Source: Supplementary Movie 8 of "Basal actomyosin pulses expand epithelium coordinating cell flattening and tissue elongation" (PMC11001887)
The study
The authors film living Drosophila egg chambers, dissected and cultured, in late oogenesis (about stages 10B to 12). They follow the follicle cells, the epithelium covering the growing oocyte, and test how Rac1, Rho1 and focal adhesions affect the shape and movement of these cells.

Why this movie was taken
It is the reduced focal adhesion condition, one of a set with wild-type and other altered backgrounds. Talin RNAi is expressed in follicle cells (Tj-Gal4 driver). The view is of the basal side of the epithelium, with the egg chamber slightly compressed to reduce curvature. Three panels show the same field: left, E-cadherin-GFP (grey), marking cell outlines; middle, LifeAct-RFP (grey), marking F-actin, including basal stress fibres; right, merge, E-cadherin green and LifeAct red. A and P mark anterior and posterior; a drawn arrow runs from P to A. The printed clock runs from 0 to 120 min, 25 frames, so about 5 min apart. Scale bar 10 µm.

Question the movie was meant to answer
When Talin is reduced, what do the follicle cells' outlines, basal area, position and basal F-actin do over this period?

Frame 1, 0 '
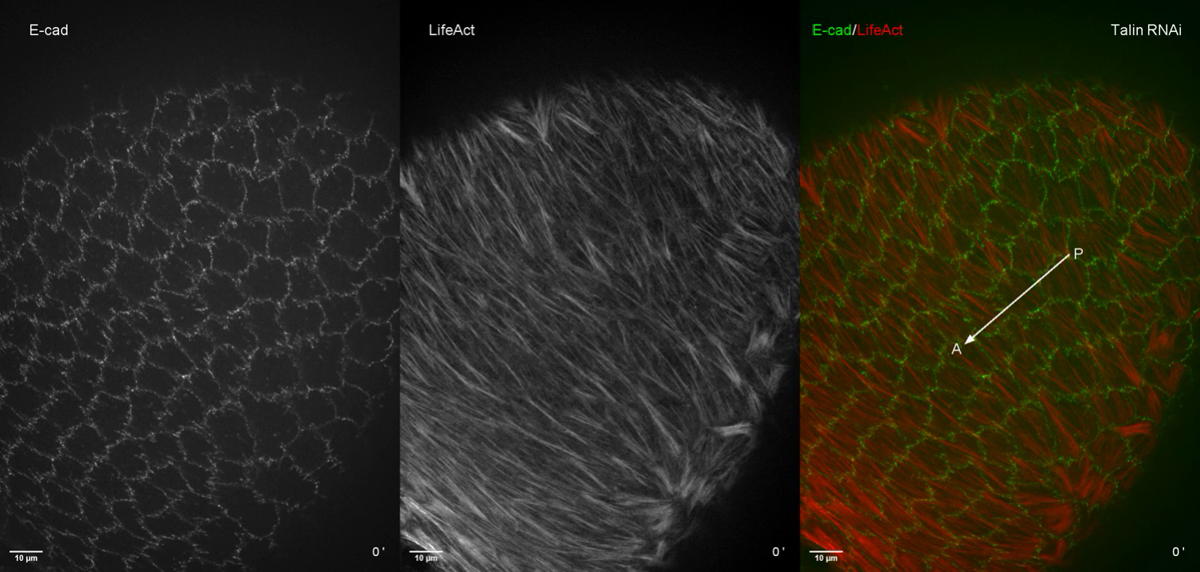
The follicle cells form a one-layer epithelium around the oocyte, and we are looking at their basal side, which faces the basement membrane. Each cell normally lays down parallel basal stress fibres across the egg chamber's long axis, anchored at their ends by integrin adhesions to the matrix. Myosin pulls on these fibres, and their alignment from cell to cell is thought to act like a corset that helps shape the egg. Talin couples integrin to actin, so reducing it should weaken the grip through which this tension reaches the matrix; in earlier stages it also lowers basal Rho1, myosin and F-actin (PMC5399299). The experiment asks whether cells can then hold their basal area, outline and position.

At the start, Talin-depleted cells still have plenty of stress fibres: LifeAct shows bundles running mostly perpendicular to the P–A arrow and lining up across neighbours, so some anchorage probably remains or the array formed before depletion was strong. Order is uneven, though. Toward the posterior the fibres look thinner and sparser, and some cells near the tissue edge gather theirs into fans or dense clumps. Wild-type flank cells do the same, so these need not mean failed anchorage. E-cadherin outlines a continuous sheet of polygonal cells about 13 µm across, with jagged, toothed borders that probably follow actin-rich protrusions running from fibre ends into neighbouring cells, as described in other egg chambers (PMC7174421). One frame cannot tell whether these cells are stable, contracting or moving.

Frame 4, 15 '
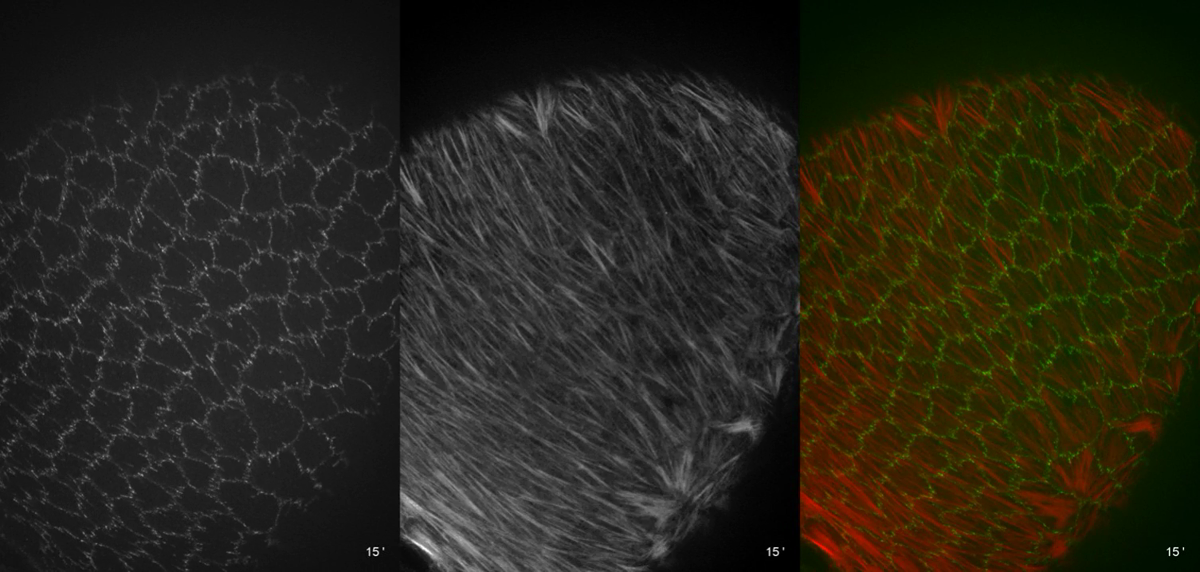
Over these 15 minutes the Talin-depleted epithelium holds its position while its basal actin is remodelled locally. E-cadherin outlines stay continuous, and most cells keep the same neighbours, roughly the same basal area and their toothed borders. There is no clear collective shift along the P–A axis, so weakened adhesion has not set the sheet sliding or made it collapse so far.

Within that stable frame, individual stress fibres brighten, fade and rearrange between time points while the overall alignment persists. This fits ongoing actin assembly and turnover, probably with fluctuating myosin pull, though small focus changes could contribute. One compact clump near the posterior-side edge loosens into separate bundles within about 5 minutes and stays spread, perhaps as local tension relaxes. So the clumps need not be permanent collapses from failed anchorage. Other fans at the edge persist, suggesting that some fibre ends still hold, through residual Talin or through links at cell junctions.

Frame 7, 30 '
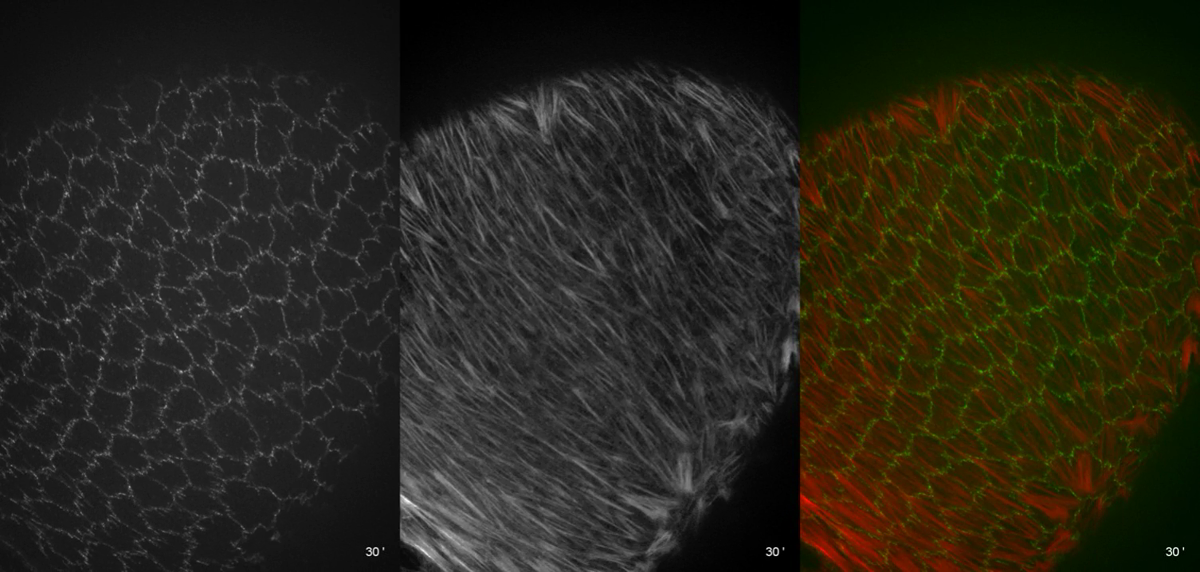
The Talin-depleted sheet still holds together, while individual cells near the tissue edge gather and release their basal actin on separate schedules. The star-shaped clump there stays dense until 25 min, then is dimmer and more spread by 30 min. In a nearby cell, a splayed fan draws into a tight, near-parallel bundle by 25 min and keeps it. A new dense patch appears further along the edge at 25 min and is larger at 30 min, although it lies at the field border and could partly have moved into view.

This lack of synchrony argues against a whole-tissue contraction or a focus shift. More likely, myosin pulls fibres together cell by cell and they spread again as tension drops. Wild-type flank cells gather actin in a similar way, so the behaviour does not require weak anchorage; neither myosin nor adhesions are visible here.

Away from the edge, stress fibres flicker but keep their alignment. E-cadherin outlines remain continuous and toothed, with basal areas steady in the interior and only about 5% lower in the edge cells that can be followed, and no clear P–A migration. Residual adhesion or junctional links probably still bear load.

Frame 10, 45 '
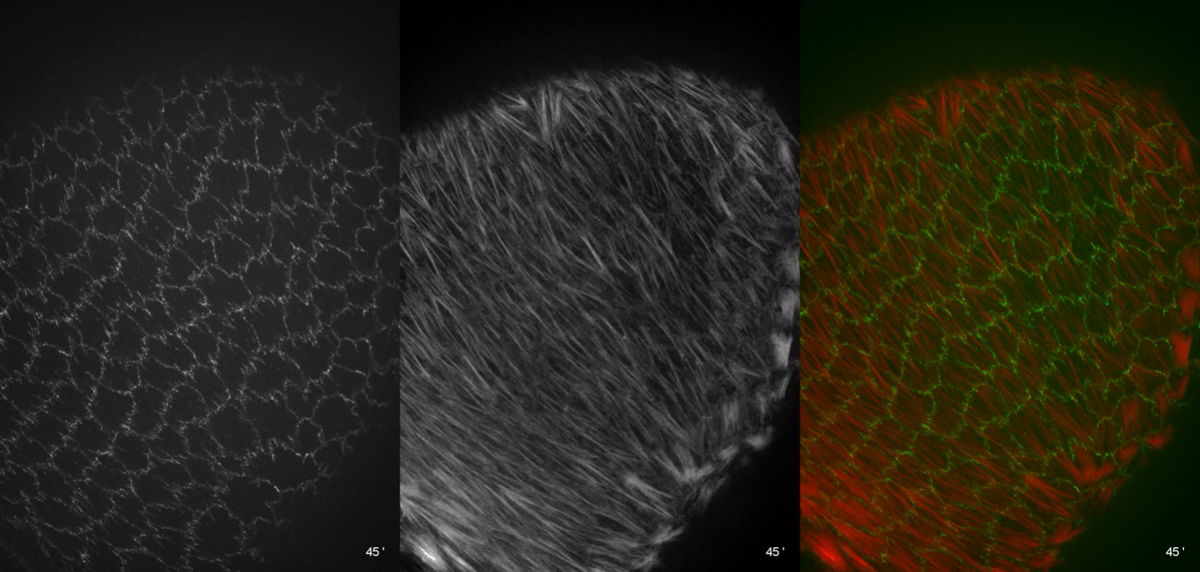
Along the curved tissue edge, the Talin-depleted cells begin to contract as a group: those that can be followed lose about 13% of their basal area between 30 and 45 min, while interior cells barely change. The edges also start to draw together. Cells on the posterior-lateral rim move inward by about 2 µm relative to the centre, along the stress-fibre direction, and cells on the opposite flank move about 1 µm the other way. Opposed movement of this kind fits tissue shortening along its fibres better than the chamber rolling.

At the same time, more edge cells hold their basal actin in dense, compact patches. At 30 min only a few stood out; by 40–45 min LifeAct shows a spaced row, roughly one per cell. One small aster condenses by 35 min, is a blunt patch at 40 min and has loosened into short parallel bundles by 45 min, so at least some gatherings reverse within about 10 minutes. Probably myosin draws the fibres together and then relaxes.

Some patches may be flank cells pulled into view. Cells turning to face us should look larger, however, so the shrinking is probably real. In the interior, E-cadherin outlines remain continuous and toothed, and the stress-fibre array keeps its alignment.

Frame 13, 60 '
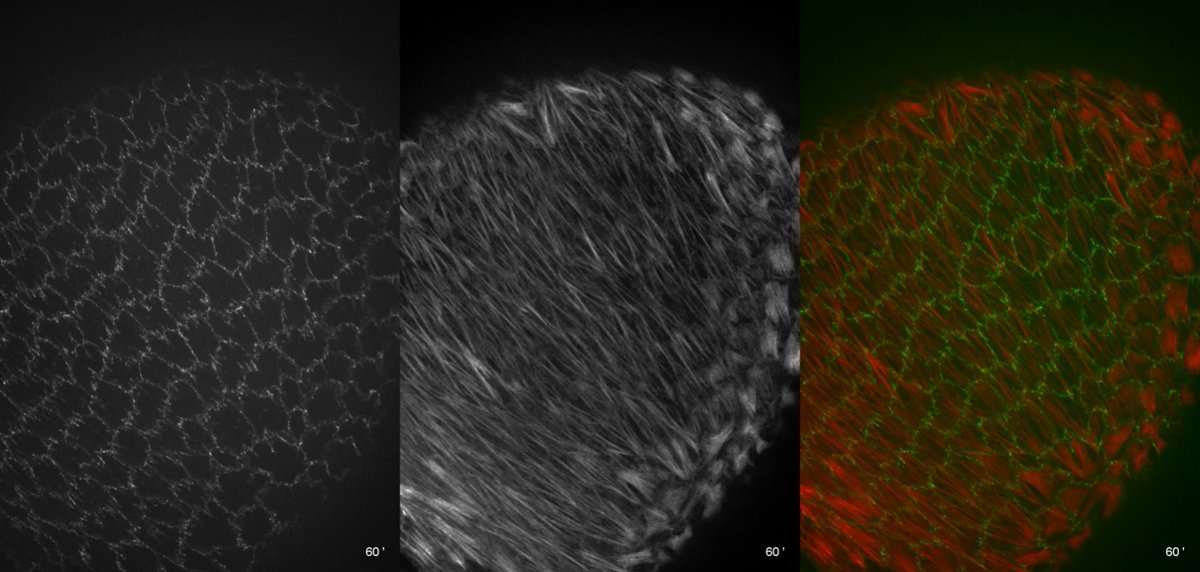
The Talin-depleted epithelium is now contracting across its width, hardest at the rim. Rim cells lose about a sixth of their basal area between 45 and 60 min, and interior cells about 5%. The interior shortens by about 3% along the stress fibres but by less than 1% along the P–A axis, as expected if the fibres themselves are shortening, probably under myosin pull.

The posterior-lateral rim now holds dense basal actin in a band about two cells deep, rather than a single row. Three blocks present at 45 min remain recognisable at 60 min, so these gatherings outlast the aster that relaxed earlier. Rim cells move steadily inward, by 2–3 µm relative to the centre, while the opposite flank moves almost 2 µm toward them, and further patches appear outside the first row and toward the posterior tip. Flank cells are therefore probably being hauled around the curved edge by the shrinking tissue; flattening of the chamber could add to this, but would not bring the two flanks together.

Away from the rim, individual bundles still brighten and fade, but the stress-fibre array keeps its alignment. E-cadherin outlines stay continuous, with no obvious neighbour loss, and interior borders remain strongly toothed.

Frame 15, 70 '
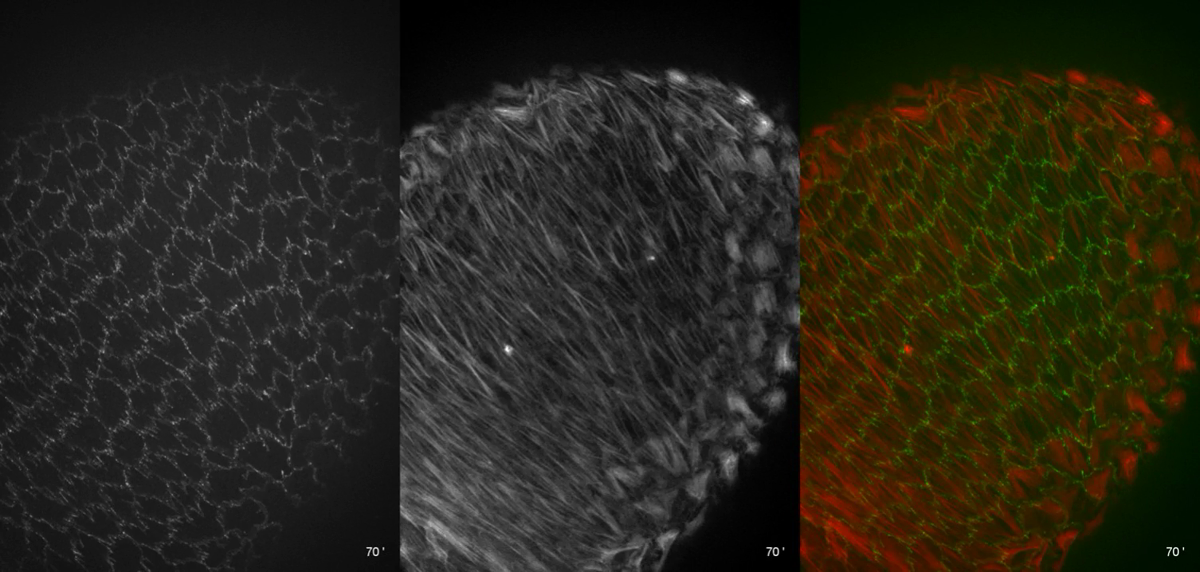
The Talin-depleted rim cells now hold basal actin as discrete, compact blocks separated by dark gaps, while the central stress-fibre array stays aligned. The cells that can be followed at the rim shrink by a further 13% in 10 minutes, to about 100 µm², and move inward by about 1.5 µm. Blocks and outlines therefore contract together, probably because myosin shortens the fibres within each cell. The contraction is also reaching the interior, where tracked cells lose about 5% of their area.

The process is not uniform. A small patch near the posterior edge becomes more distinct by 65 min, and compact patches gather at the posterior tip by 70 min; on the flank beside it a steep fan loses brightness and a flatter bundle persists. A bright bundle in the anterior corner of the array also dims. Two bright actin spots inside the array appear only at 70 min, so I would not interpret them yet.

E-cadherin outlines remain continuous, with no obvious neighbour loss. Teeth are still evident in the interior, but several contracted rim cells now have smoother, curved borders. The toothed contacts there may be lost as the fibres that reach into them shorten.

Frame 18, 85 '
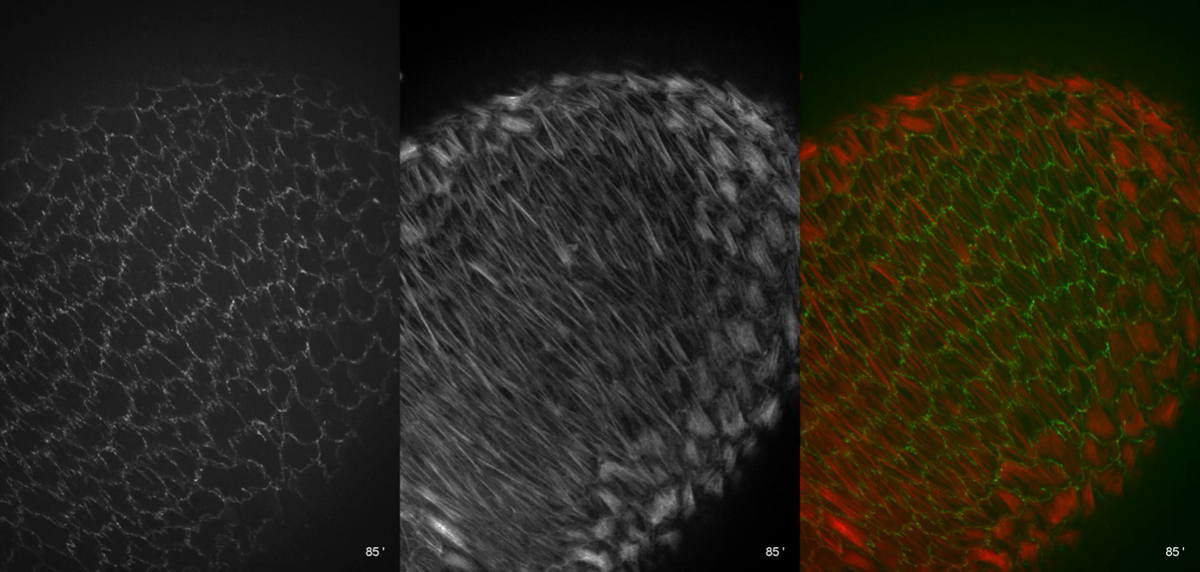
Contraction now moves into the interior of the Talin-depleted sheet while the rim cells stop shrinking. Between 70 and 85 min, tracked rim cells stay near 100 µm², but interior cells fall from about 123 to 114 µm², shortening about five times more along the stress fibres than along the P–A axis. The posterior-lateral rim moves another 2 µm inward and the opposite flank about 3 µm toward it, and E-cadherin outlines beyond the blocks become more complete, so more of the flank is being drawn into view.

The rim cells show their basal actin as broad, striated blocks, in a band two to three cells deep. Contraction and release continue within that band. One rim cell draws its actin into a narrow, bright bundle by 75 min, which persists at 80 min and is a wider, dimmer block by 85 min. A brighter block nearby splays into separate filaments. Probably myosin pull rises and falls cell by cell. Because many blocks resolve into short parallel fibres, they are shortened stress-fibre arrays rather than collapsed clumps.

The central array stays aligned, and the anterior-corner bundle that had dimmed brightens again by 75 min. The two actin spots are gone by 75 min. Neighbours are not obviously lost.

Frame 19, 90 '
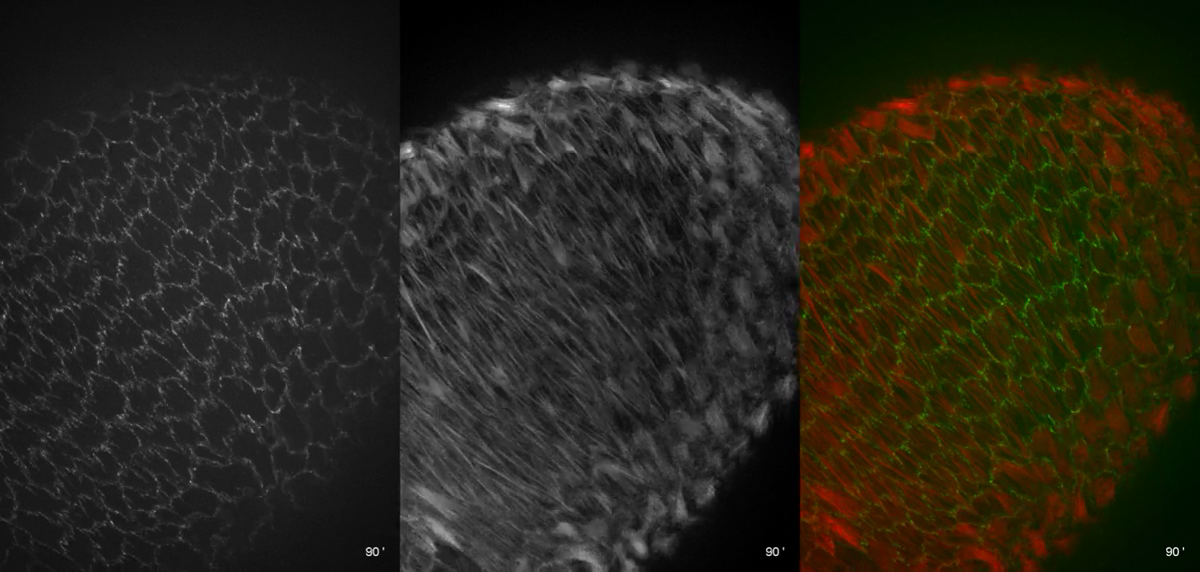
The Talin-depleted sheet goes on shrinking slowly: interior cells lose another 2–3% of their basal area in these 5 minutes, and the rim moves about 1 µm further inward, now partly toward the anterior.

The sharp striations in the rim cells' actin blocks disappear at once, but this should not be read as fibres coming apart. Fine detail drops across the whole field in both markers from this frame, as it does at the same frame in the wild-type and Paxillin movies, so it belongs to the recording. The same loss makes E-cadherin borders look smoother.

A coarser change does remain. LifeAct over the posterior-lateral rim dims by about 7% and its blocks stand out less, while actin along the opposite flank becomes brighter. Opposite changes on the two sides fit a small tilt of the chamber; a regional drop in tension is also possible. Several blocks keep their place and outline. The central array is still aligned, with long bundles running across neighbouring cells, and E-cadherin remains continuous with no clear neighbour loss.

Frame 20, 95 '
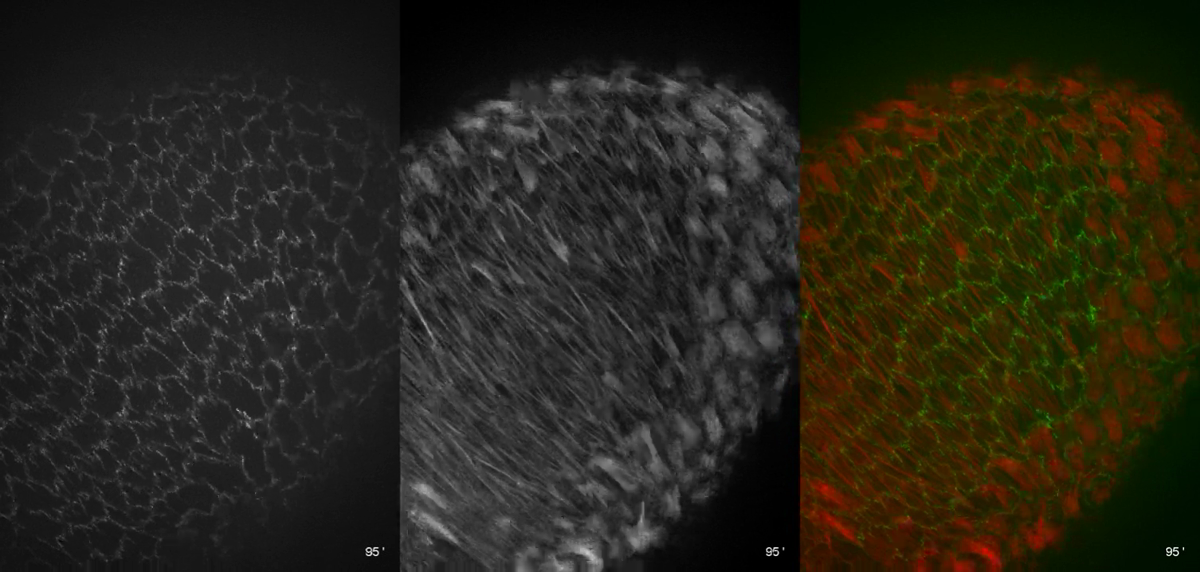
The Talin-depleted posterior-lateral rim cells show dense basal actin again, about one compact block per cell, so the dimming at 90 min was not lasting actin loss. LifeAct there is back to at least its 85 min level within 5 minutes, across a band two to three cells deep and in much the same places, while the opposite flank dims. This mirror-image change again fits the chamber tilting slightly, although the image still lacks fine detail everywhere, so missing striations say nothing about the fibres.

Some changes look local. A cell on the rim's anterior end now has a sharp, splayed actin fan, while a very bright bundle on the opposite flank has dimmed. Compact actin patches also stand out inside the array, perhaps brief local contractions.

Under this, the slow contraction continues. Interior cells lose another 2–3% of their basal area, mostly by shortening along the stress fibres, and rim cells advance about 1 µm or more, largely toward the anterior. Central stress fibres remain aligned, and E-cadherin outlines stay continuous with no clear neighbour loss.

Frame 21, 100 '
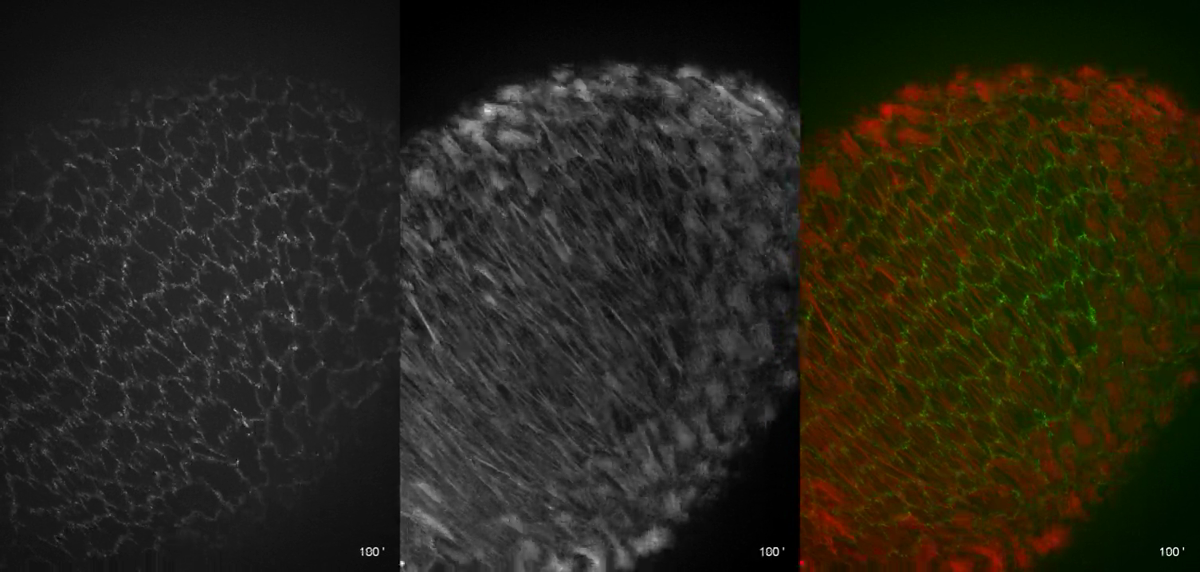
The posterior-lateral rim cells of the Talin-depleted epithelium lose much of their dense basal actin signal for a second time, while cells along the opposite flank keep or gain theirs. LifeAct falls by about 13% across a band several cells wide and becomes mesh-like, and rises by a similar amount on the other side, yet E-cadherin outlines in the dim band remain visible. That pairing suggests the chamber is tilting, more than a shared loss of stress fibres. A regional drop in myosin tension remains possible.

Smaller changes look more cell-specific. The dense patch inside the array thins into a longer, dimmer bundle in nearly the same place, as expected if a brief contraction relaxes, while two short bright patches stand out nearer the anterior. The splayed fan at the rim's anterior end is no longer distinct.

Long central fibres stay aligned. E-cadherin shows the same continuous mesh, but it goes on tightening: interior area falls by another 2–3%, and rim cells move about 1 µm, partly toward the anterior. The rim cells themselves stay near 100 µm², so they are neither contracting further nor spreading.

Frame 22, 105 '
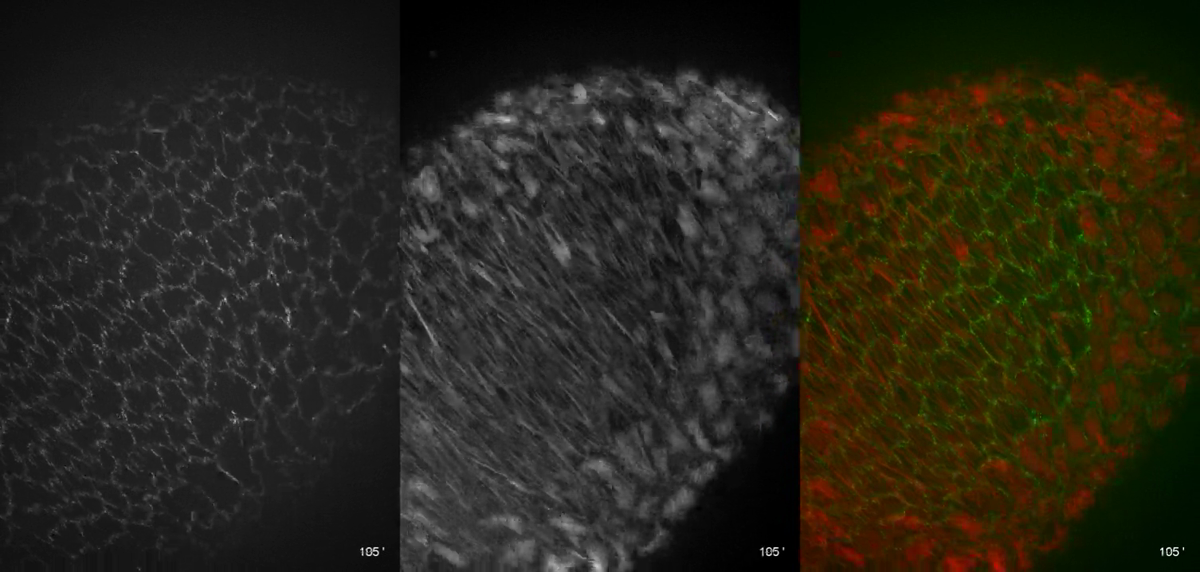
Single Talin-depleted cells now gather their basal actin inside the aligned array, not only at the rim. The bundle that had thinned by 100 min is dense and blunt again in nearly the same place, and blocks become distinct in a few cells between the array and the rim on both flanks. Thin stress fibres beside them stay visible and unchanged, so a focus change alone explains this poorly. Probably myosin pulls fibres together in repeated bouts, cell by cell. Nearer the anterior, one of the two short bright patches disappears and the other persists as a narrow streak, so neighbouring cells remain out of step.

Separate actin blocks also re-emerge along the posterior-lateral rim, but only partly: LifeAct and block contrast stay below their 95 min level. The second fading is therefore not simply reversed.

E-cadherin outlines remain continuous around the gathering cells, with no obvious neighbour loss, while the interior as a whole tightens by about 2% and rim cells creep about 1 µm toward the anterior. Local actin bouts thus ride on a steady loss of basal area.

